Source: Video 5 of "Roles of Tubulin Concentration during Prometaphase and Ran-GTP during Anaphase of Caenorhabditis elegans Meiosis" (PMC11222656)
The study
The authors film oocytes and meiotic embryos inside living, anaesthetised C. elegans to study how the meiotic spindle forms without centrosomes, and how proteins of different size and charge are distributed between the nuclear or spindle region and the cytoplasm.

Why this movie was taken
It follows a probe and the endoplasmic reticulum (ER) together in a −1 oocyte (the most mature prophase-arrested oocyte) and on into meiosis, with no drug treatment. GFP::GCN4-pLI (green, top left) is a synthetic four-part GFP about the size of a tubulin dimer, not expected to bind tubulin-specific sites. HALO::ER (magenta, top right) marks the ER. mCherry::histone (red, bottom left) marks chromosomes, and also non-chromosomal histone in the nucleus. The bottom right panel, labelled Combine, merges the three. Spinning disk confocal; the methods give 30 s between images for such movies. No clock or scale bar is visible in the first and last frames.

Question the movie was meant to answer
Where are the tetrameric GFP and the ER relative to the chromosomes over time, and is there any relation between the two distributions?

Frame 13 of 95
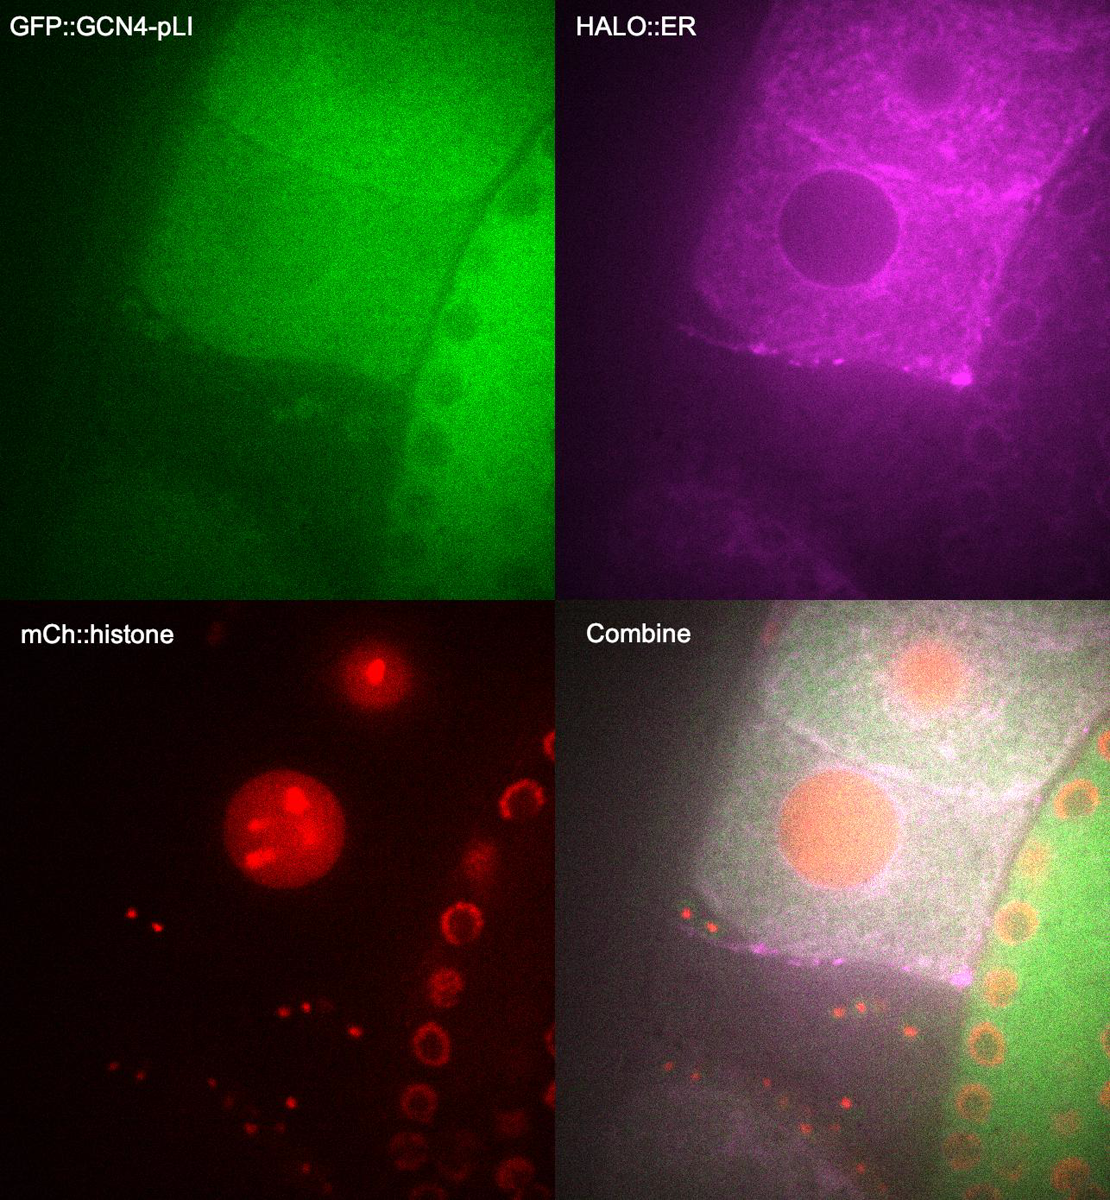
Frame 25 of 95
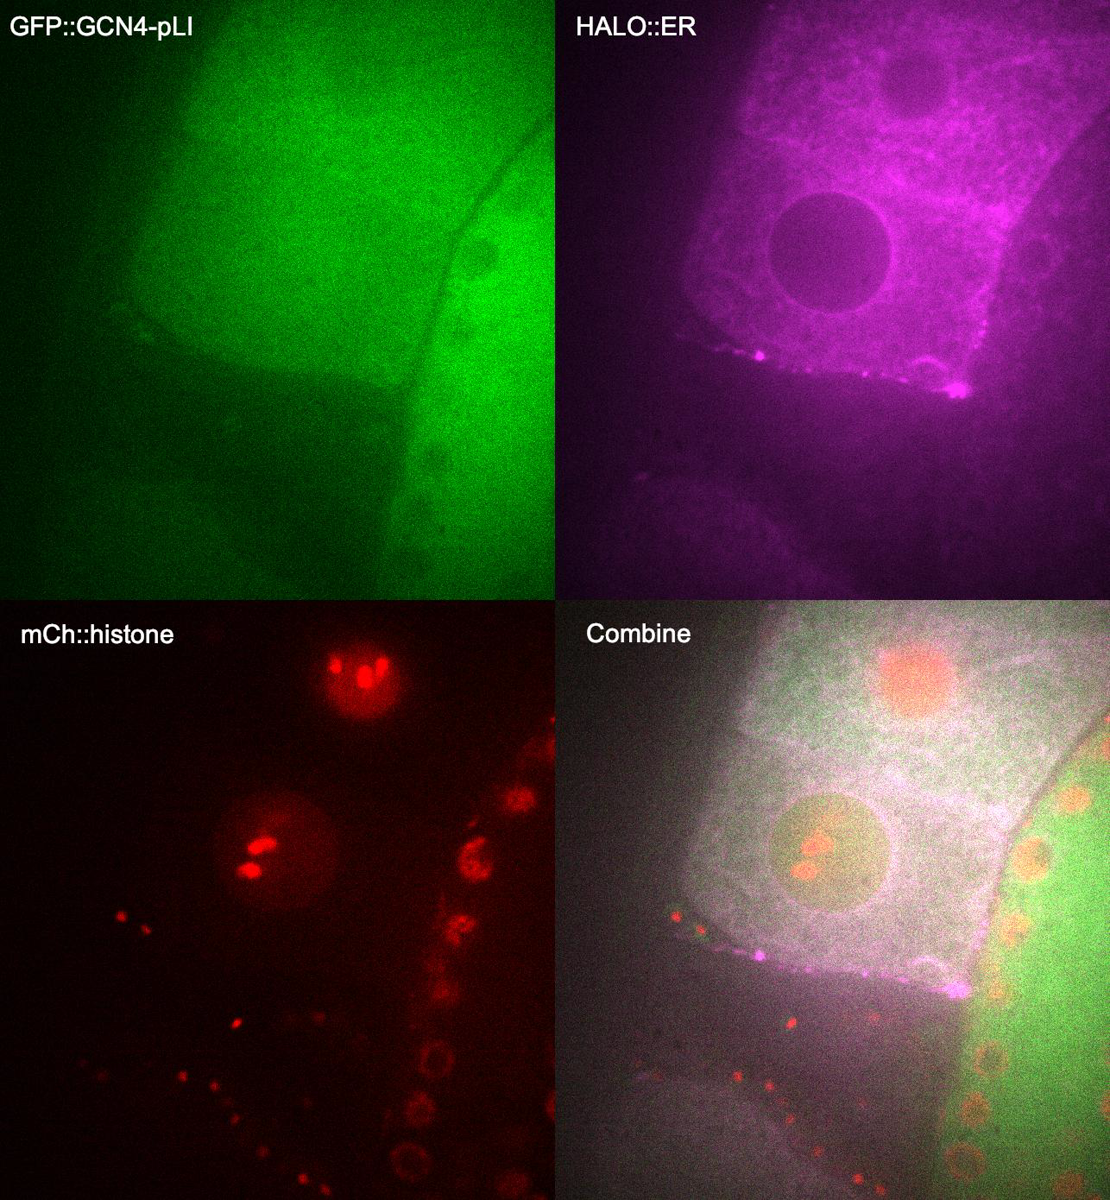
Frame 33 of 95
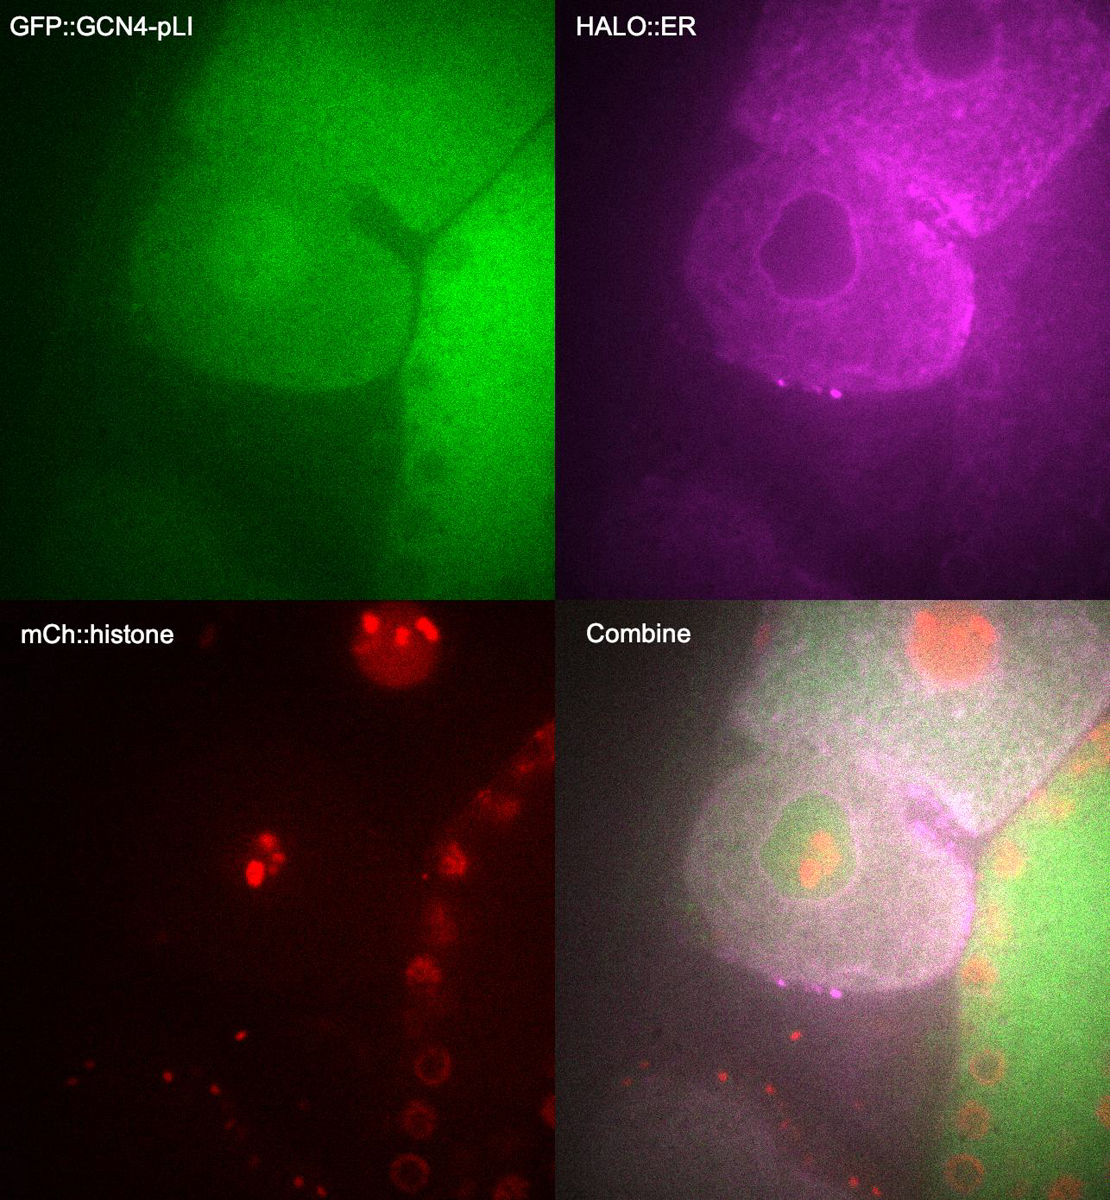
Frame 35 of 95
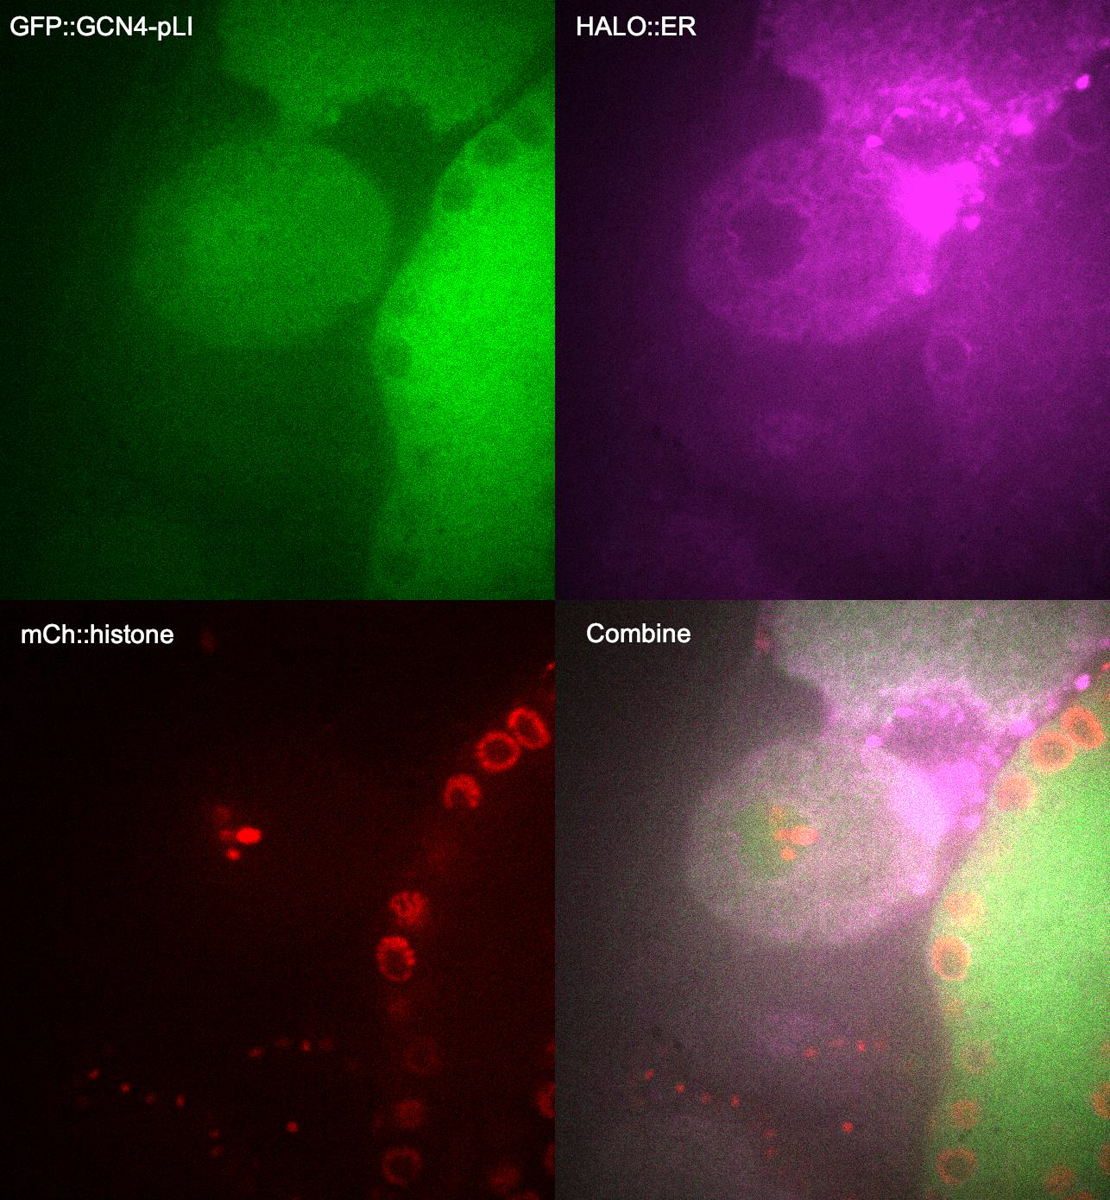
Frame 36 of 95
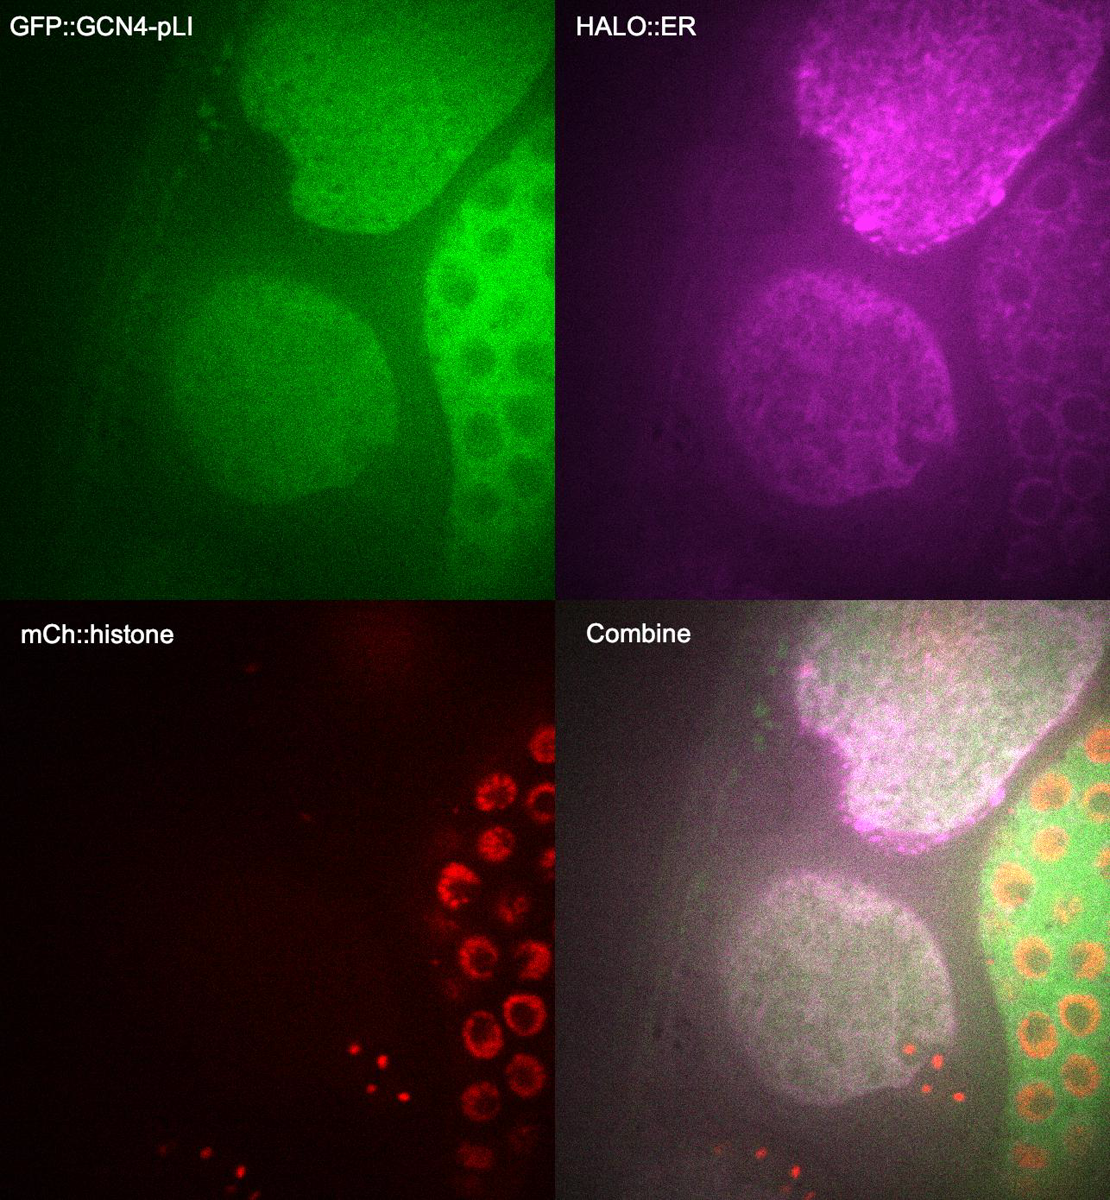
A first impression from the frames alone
An inert tetramer becomes enriched as the nucleus turns permeable, while the ER rim still looks closed. Seen: GFP::GCN4-pLI goes from slightly below cytoplasm to about 9% above it by frame 25 and 14-18% by frames 32-33, over the same minutes that free histone leaves. The ER rim stays largely continuous and ER was already excluded beforehand. Inference: opening the envelope lets the probe reach the level set by accessible volume, with organelles crowding the cytoplasm. An alternative is that departing soluble nuclear proteins, with free histone as the visible example, reduce nuclear crowding so the tetramer can move in. A probe with no expected tubulin binding gathers where tubulin would be needed, before any collapse of the membranes.

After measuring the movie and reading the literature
Inert tetramer fills the oocyte nucleus as reported
In the one filmed worm egg whose nucleus became leaky, an inert protein cluster rose to about 20% brighter inside the nucleus than around it while the membrane rim still looked whole, as the source paper already reports and plots.

What could not be tested comes first: whether the envelope is open, and whether organelle volume sets the level. That needs photobleaching or volumetric data, and this is one oocyte in one plane.

Before its first meiotic division the worm oocyte's nucleus loses its permeability barrier. The first reader saw an inert, tubulin-sized GFP tetramer gather there while the ER rim still looked whole. In 1 of 1 oocyte, the pixels agree. Nuclear GFP is steady at 0.984 of neighbouring cytoplasm for 16 frames, passes 1 at frame 18, and reaches 1.10 at frame 25 and 1.20 at frame 32. A fixed disc and ring, blind to the outline, give the same rise. Free histone leaves at the same time at first; over the whole interval GFP lags by about two frames. ER was excluded beforehand, and the rim stands out in at least 94% of sectors until frame 32.

Several measurements limit this. About half the ratio change is dimming of nearby cytoplasm rather than nuclear brightening. An intact neighbouring nucleus drifts by 0.05, though never above 1.00. ER signal rises inside the nuclear disc late, so frames 32-33 are weak. Direction and timing are secure; the exact percentage is not.

It repeats: in Video 10, 3 of 3 mitotic breakdowns reach about 1.3-1.4, while 8 of 8 measurements of intact two-cell nuclei are below 1. Video 3, with a tubulin mutant, shows the trend only.

The interpretation is partly supported. Entry into an organelle-poor space fits the timing and the paper's organelle areas. Volume alone fails the paper's own tests: small HALO and ribosomes settle at 1:1, and changing the tetramer's charge delays or abolishes enrichment. Nuclear crowding is weakened, since GFP keeps rising after free histone has nearly gone, but unseen proteins could still leave.

None of this is new. The legend states it, Fig 4B plots it for ten oocytes, Fig 4A draws the model and Fig 5D shows the ER ring. The requested probes of other size and charge are in Figs 7, 8 and S5.

The remainder is small: the late rise accompanies a shrinking ER outline. Shrinkage does not trap the probe, since ratio times estimated volume falls. Slow equilibration is the simplest reading.

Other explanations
1. Departing nuclear proteins reduce nuclear crowding. For: GFP and histone midpoints coincide when fitted to f28. Against: GFP rises 0.013 per frame in f26-32, against 0.014 in f17-26, when only 6% falling to 1% of free histone remains; fixed-geometry slopes agree, 0.012-0.014 in f26-31. Small GFP and HALO are about 1.5-1.8-fold nuclear before breakdown (Fig 7D), which argues against a crowded intact nucleus. Other proteins, unseen, could leave later. About 10%.
2. Focus, bleed-through or shading. For: cytoplasm dims as the oocyte moves, the intact neighbour drifts by 0.05, and ER in the fixed disc rises from 0.80 to 0.87 late. Against: mCherry falls while GFP rises; ER ratio is flat in f22-26 while GFP gains; mixing in cytoplasm would pull a ratio toward 1, not above it. Below 5% for the whole rise; it may distort the size of the late rise.
3. A nuclear ligand exposed at breakdown. For: charge and size selectivity. Against: a designed bundle and a tubulin mutant behave alike. About 10%.
4. Concentration by shrinkage. For: radius falls from 60 to 50 px late. Against: over half the rise precedes it, and ratio x radius cubed falls to 0.64. That product assumes a centred sphere, not checked in z. About 5%, late part only.

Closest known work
PMC11222656 (opened; source, nearest): same probe, stage, histone reference and explanation, N=10. Left over: a frame-by-frame comparison with the ER rim and nuclear radius, in one oocyte.
PMC11042349 (opened at passages): preprint of the same work; the same film is described as its Video 3.
PMC12495482 (opened at passages; same group, 2025): fenestrated ER sheets persist to metaphase I and forcing ER into the spindle widens it; no concentration data found in what I read.
PMC10216430, PMC8834467 (search openings only): Dictyostelium nuclei become permeable while membranes persist; other organism and probes.
Schweizer 2015, Yao 2012, Hayashi 2012, Metivier 2021: not opened; known here only as cited by the source.

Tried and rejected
Shrinkage as the concentrating force. Bleed-through, clipping and shading as the whole cause. V3 automatic tracking failed after frame 8 and was redone with hand-set centres; late V3 ratios near the cell edge are not trusted, and its start above 1 conflicts with Fig 4C's 0.9. V10 zygote tracker wanders and merges pronuclei; two-cell centres were set by hand at a few frames. Frames 34-35 dropped: the oocyte moves and the outline fit fails. The claim of a single shared midpoint was narrowed to the early part, because the full fit gives a two-frame lag.

